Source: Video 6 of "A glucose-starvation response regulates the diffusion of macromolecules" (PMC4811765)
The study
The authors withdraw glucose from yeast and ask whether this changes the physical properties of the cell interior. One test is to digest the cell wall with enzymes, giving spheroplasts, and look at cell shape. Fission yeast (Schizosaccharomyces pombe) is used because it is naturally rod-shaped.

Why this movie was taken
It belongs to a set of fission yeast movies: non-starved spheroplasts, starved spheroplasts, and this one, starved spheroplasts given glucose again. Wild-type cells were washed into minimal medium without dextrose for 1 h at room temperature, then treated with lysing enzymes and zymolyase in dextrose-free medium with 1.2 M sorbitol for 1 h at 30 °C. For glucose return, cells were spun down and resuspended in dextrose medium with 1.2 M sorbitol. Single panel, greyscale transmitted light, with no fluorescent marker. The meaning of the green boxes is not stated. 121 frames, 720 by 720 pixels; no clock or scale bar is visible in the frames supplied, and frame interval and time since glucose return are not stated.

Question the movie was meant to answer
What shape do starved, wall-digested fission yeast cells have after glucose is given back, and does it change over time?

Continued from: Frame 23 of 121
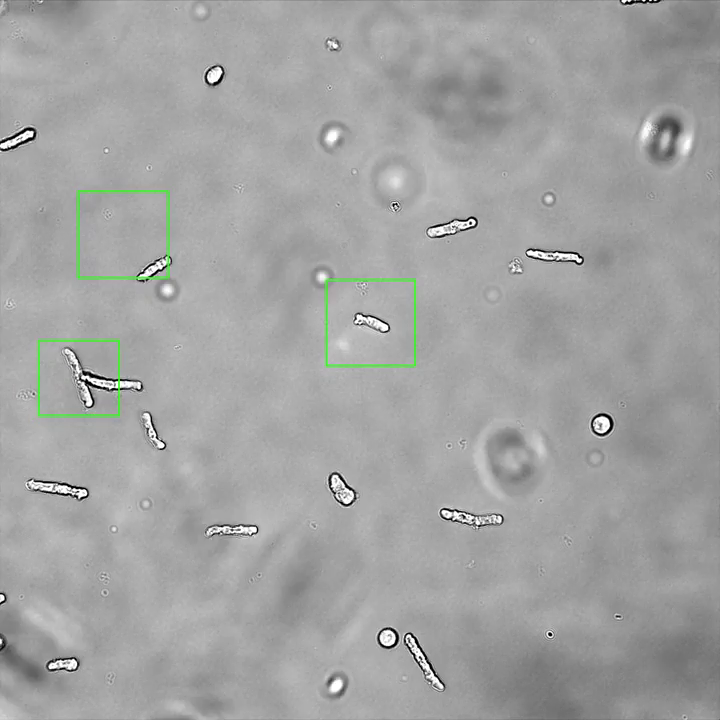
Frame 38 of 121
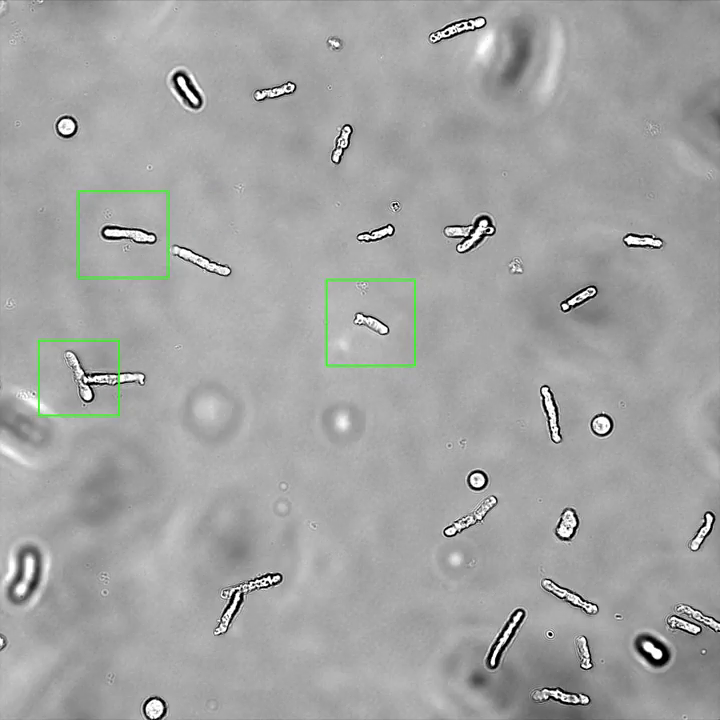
Attached starved rods now begin to relax. The long cell at the base of the Y is about 10–15% shorter than before, and its lower end is smoother and blunter. A rod that arrived and stuck inside the once-empty box has also shortened by about a tenth since it settled, and one end has become smooth and thick-edged. If the cytoplasm is fluidising after glucose return, or leftover wall is yielding, tension would pull the cell ends inward. A tilt out of the plane could also shorten a rod, so each remains tentative. The boxes probably mark attached cells that can be followed.

The two-lobed body supports real compaction: after resting against the bent cell it moves on about a quarter shorter than when it first arrived, and no narrower, with its waist largely filled.

Relaxation is not general. The knobbed cell is unchanged, even after a passing rod appeared to touch its knob. The bent cell is turned by its visitor but keeps its length, V and side bump. The lever cell keeps its length and shows a small hook at its free tip, probably exposed by rolling.

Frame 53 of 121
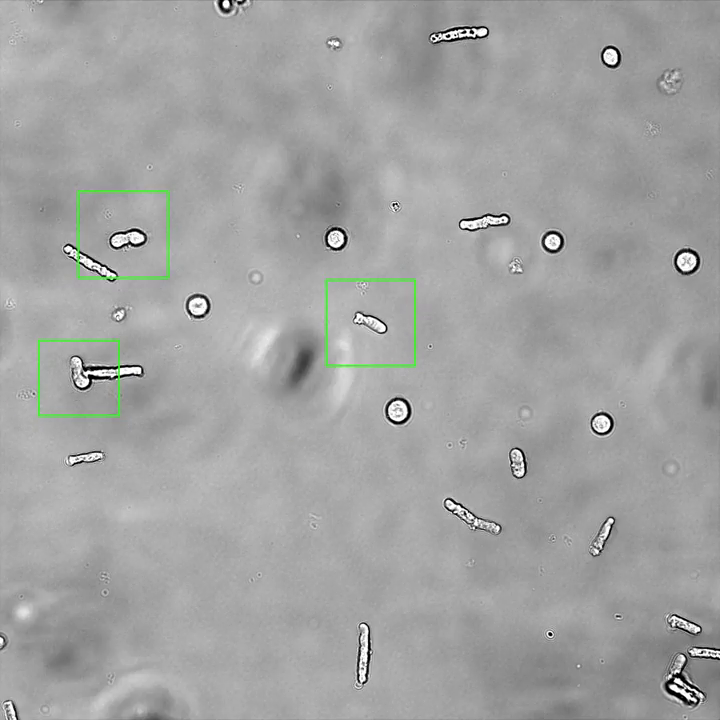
Some attached starved rods are now clearly relaxing after glucose return. The rod in the upper box shortens by more than a quarter without leaving its place, and becomes two smooth, broad lobes joined at a waist. Tilt could shorten a rod but not widen it, so this is real rounding, roughly as expected if tension redistributes a constant volume. Both ends draw inward and no empty wall is visible behind them, although a thin remnant could be missed. The waist is probably a septum or residual wall band. Earlier two-lobed arrivals may have been similar intermediates.

The base of the Y keeps contracting, by about a third, while its lower end grows rounder, so its earlier shortening now looks genuine. The attached lever cell stays long, and the knobbed cell looks slightly smoother but keeps its knob, so timing differs between cells.

Fluidising cytoplasm as energy recovers would explain this, but so would carried-over enzyme still weakening leftover wall. More circular cells are present, consistent with wider rounding, though most drifted in already round.

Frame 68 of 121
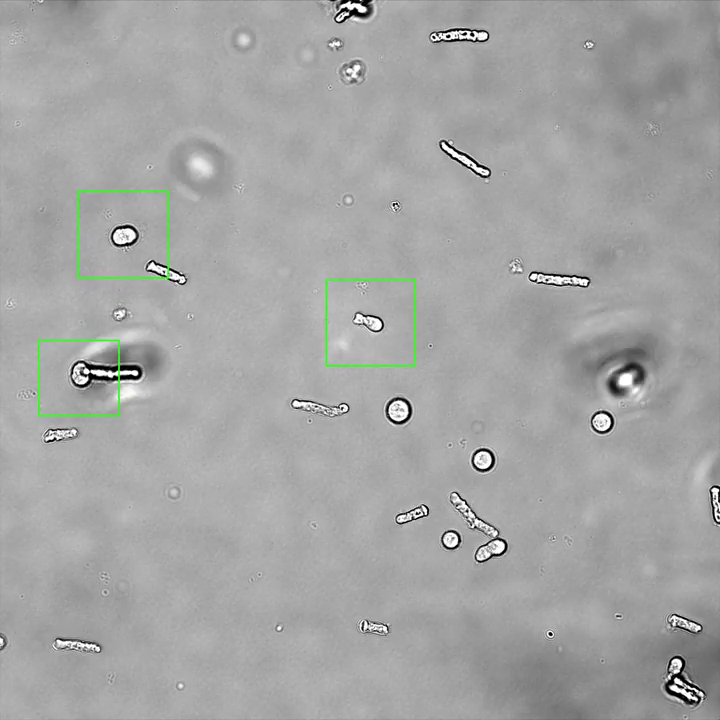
The attached starved cells continue toward spheres, now far enough to show surface tension winning over whatever held them. The two-lobed cell in the upper box shortens steadily by roughly another quarter, and its lobes merge into a smooth oval with only a faint waist. A complete, rigid septum, which I proposed, is now less likely; a yielding wall band fits better. The base of the Y goes from a short rod to almost round without leaving its place.

The knobbed cell, long unchanged, now joins in: its free end swells and rounds while the stuck knob and neck stay narrow. A cell in the lower-right clump similarly forms a round head on a narrow neck. Such uneven rounding suggests leftover wall still gripping one end, though local cytoplasmic stiffness could do the same.

The lever cell and the attached rod near the top edge remain long, so recovery is unsynchronised. Without an enzyme-only control here, refluidised cytoplasm and continuing wall digestion both remain possible.

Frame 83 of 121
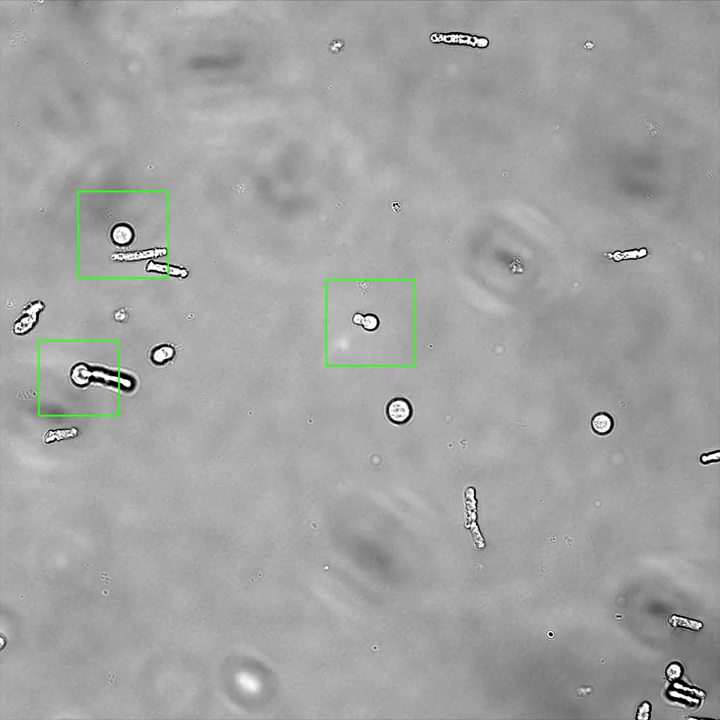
The attached cells finish relaxing into spheres. The cell in the upper box loses its last faint waist early in the interval and then stays circular; its diameter lies between its former length and width, as expected for rounding at nearly constant volume. It holds that shape while a stiff rod drifts against it and swings past. The base of the Y stays round.

The knobbed cell shortens further and becomes two smooth, unequal lobes. Its once-irregular knob has rounded too, so my idea that leftover wall grips that whole end now looks less likely; a constraint confined to the neck, such as a wall band or septum, fits better. In an open, fluid connection, the smaller lobe's higher pressure should empty it into the larger. The head in the lower-right clump also becomes a sphere.

The lever cell, the attached rod near the top edge and several others remain elongated. Recovery is therefore still uneven, through different rates of cytoplasmic refluidisation or different amounts of leftover wall.

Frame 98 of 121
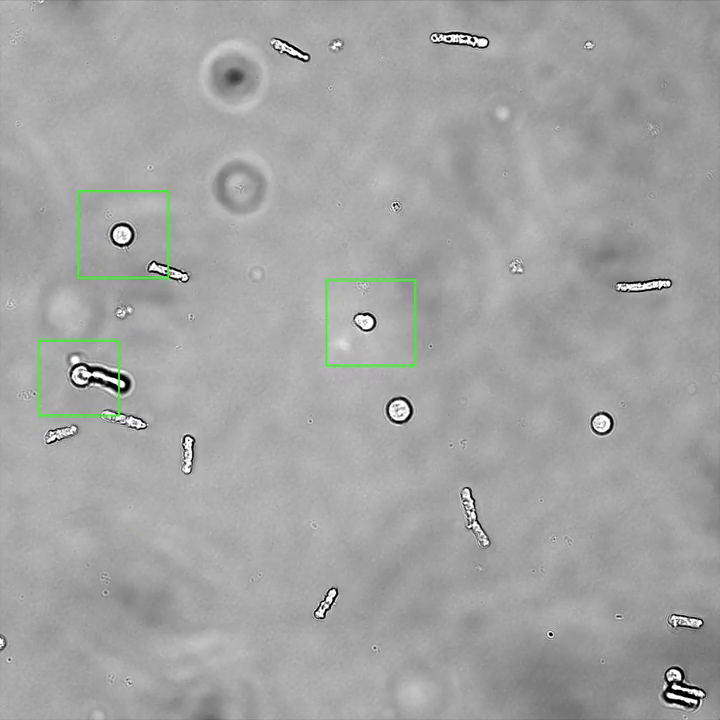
The knobbed cell is completing the same relaxation as its neighbours: its two lobes draw together step by step while it stays attached. Its length falls by roughly 15%, and the deep neck fills into a shallow notch, leaving a compact pear shape. A narrow neck that widens this way argues against the complete septum I offered for it; a wall band that gives way, or a local cytoplasmic constraint that softens, fits better. Tension can then pull the lobes into one body, probably on its way to a sphere.

The cells that had already rounded stay round, so the spherical form looks like a stable end state. In the lower-right clump, the round head sits slightly closer to its neighbours, perhaps as its neck retracts. The lever cell is still a rod, but its visible length falls by nearly a tenth while its free end curves and its edge grows thicker and darker; that could be slow shortening, or its tip lifting off the glass. The rod near the top edge and several drifting cells remain elongated. Recovery is still incomplete, and this alone cannot separate cytoplasmic refluidisation from continuing wall digestion.

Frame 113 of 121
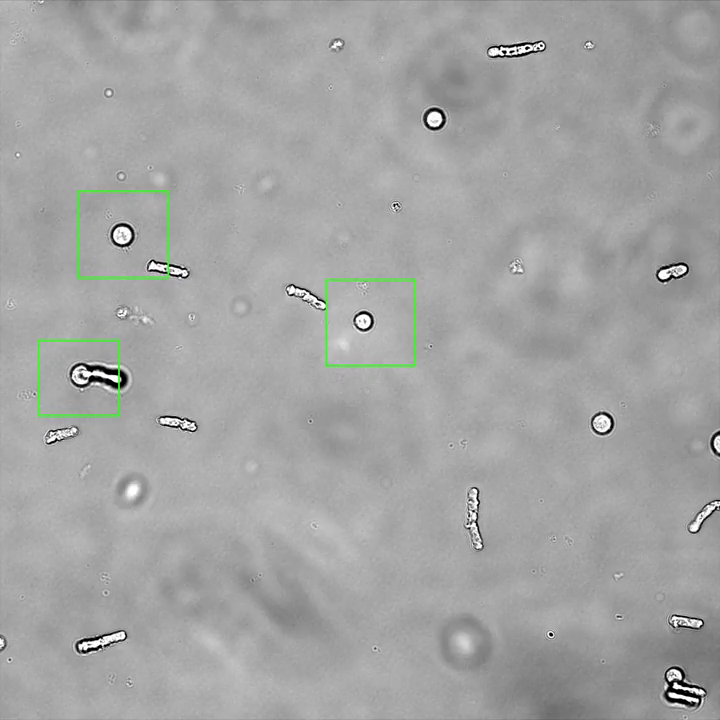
The knobbed cell finishes relaxing: its remaining notch fills over the first half of the interval, and it then stays circular at the same attachment point. Its diameter lies between the pear's length and width, as expected when tension rounds a nearly constant volume. The neck was therefore only a temporary barrier, whether yielding wall band or locally stiff cytoplasm. All three boxes now hold a rounded spheroplast that was elongated earlier. The lever cell in one box is still a rod, though it again looks nearly a tenth shorter; with its free end thick-edged, tilt and slow contraction cannot be told apart.

Other cells keep resisting. The rod near the top edge comes loose, some frames after a passing rod touched it, and drifts away at the same length. The large circular cell also detaches after a similar contact and travels off still circular. A kinked rod lower in the field pivots slightly but keeps its side notch. A short two-lobed cell tumbles through with its waist and length intact; it may be an intermediate, but its earlier shape is unknown. Recovery remains uneven, and refluidised cytoplasm and continuing wall digestion still cannot be separated here.

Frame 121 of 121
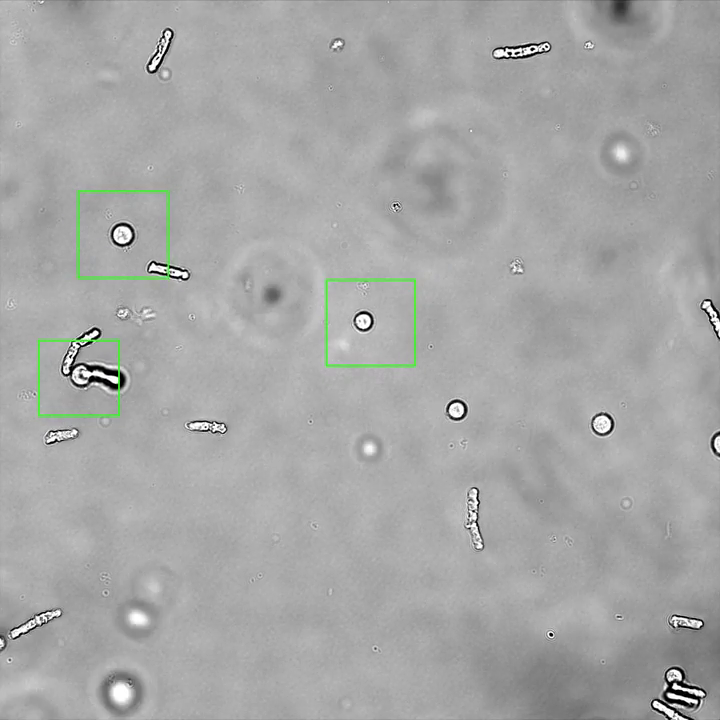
The rounded cells have reached a stable end state: all three boxed spheroplasts stay circular at the same attachment points to the end of the movie. A bent rod drifts in late and comes to rest against the round base of the Y without visibly denting it, and several free spheres travel through still circular.

The remaining rods still resist tension. One tumbles past the rounded knobbed cell and off toward the edge, keeping its length and its pointed tip; another reaches the lower-right clump as a rod, and the kinked rod does not change. The lever cell is still a rod, about a quarter shorter in view than before its tip went out of focus, so it may be relaxing late or tilting. The two-lobed cell left the field before showing whether its waist would fill.

Over the movie, then, some starved, elongated spheroplasts became spheres after glucose returned, each at its own time, and none was seen to go back. In the companion movie of starved spheroplasts without glucose, attached rods stay rods over as many frames, which fits energy recovery fluidising a solid-like cytoplasm. Neither frame interval is stated, so continued digestion of leftover wall is less likely but not excluded.

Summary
Fission yeast normally stay rod-shaped because a stiff wall contains turgor; without it, tension should round a fluid cell. Through about frame 23 most starved spheroplasts kept rod shapes, kinks and knobs while tumbling and touching neighbours, although glucose was already back. One drifting cell was an exception: short and waisted at frame 4, it was nearly circular by frame 11 and stayed so. Something solid-like, in the cytoplasm or leftover wall, resisted tension in the others.

Attached rods then relaxed, each on its own schedule. The base of the Y shortened by frame 38 and was almost round by 68. The upper-box cell, already shortening at 38, was two-lobed at 53, oval at 68 and round by 76. The knobbed cell began swelling between 53 and 68, was a compact pear at 98 and a sphere by about 108. A cell in the lower-right clump rounded by 83. These stayed round, while others remained elongated to frame 121; the lever cell looked about a quarter shorter late on, from contraction or tilt. Energy recovery fluidising the cytoplasm is the likely explanation. Frame interval is unknown, so no rates can be given.

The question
Largely answered. After glucose return, starved wall-digested cells are at first mostly elongated, and some become stable spheres, each followed individually. So shape changes over time, but only in some cells. Round outlines rose from about one in ten in-focus objects early to one in three late; flow and repeated counting of attached cells make this only a guide.

The companion movies help. Starved spheroplasts without glucose stayed rods over as many frames (round outlines 3% or fewer), and one slid out of its wall as a straight rod, leaving the empty shell: its shape did not need the wall. Non-starved cells squeezed out as spheres. Here the boxed cells rounded in place with no visible shell, which favours softening cytoplasm over wall digestion. Unknown intervals and different preparations prevent proof. In other work, acutely starved fission yeast kept their shape only when dehydrated by high sorbitol, and shape preservation was often not lasting, with delayed rounding (PMC6857596), so spontaneous rounding needs a time-matched control.

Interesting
1. Some cells never responded. The kinked rod at frame 121 is the bent cell from the start, attached at one place since about frame 8 and unchanged in length (identity sure, cause unknown). In deeply starved fission yeast, too, some cells stayed solid an hour after glucose (PMC6857596). It may be dead, energy-poor or better walled. Test: image viability, ATP or pH reporters and a glucan stain in the same cells.

2. Two attached cells rounded through lobes joined at a neck that later filled, and drifting two-lobed cells also shortened (shape change clear, cause uncertain). A wall band, incomplete septum or stiff cytoplasm could delay mixing. Test: stain glucan, mark the septum and contractile ring, and track particles across the neck.

3. The upper-box and knobbed cells round at nearly constant volume, within about 20%, so they should need roughly a quarter less surface, while rough outlines became smooth (rough estimate; moderately sure). Excess membrane could be folded, stored or internalised. Test: measure three-dimensional volume and area with a membrane dye, and follow endocytosis and eisosomes.

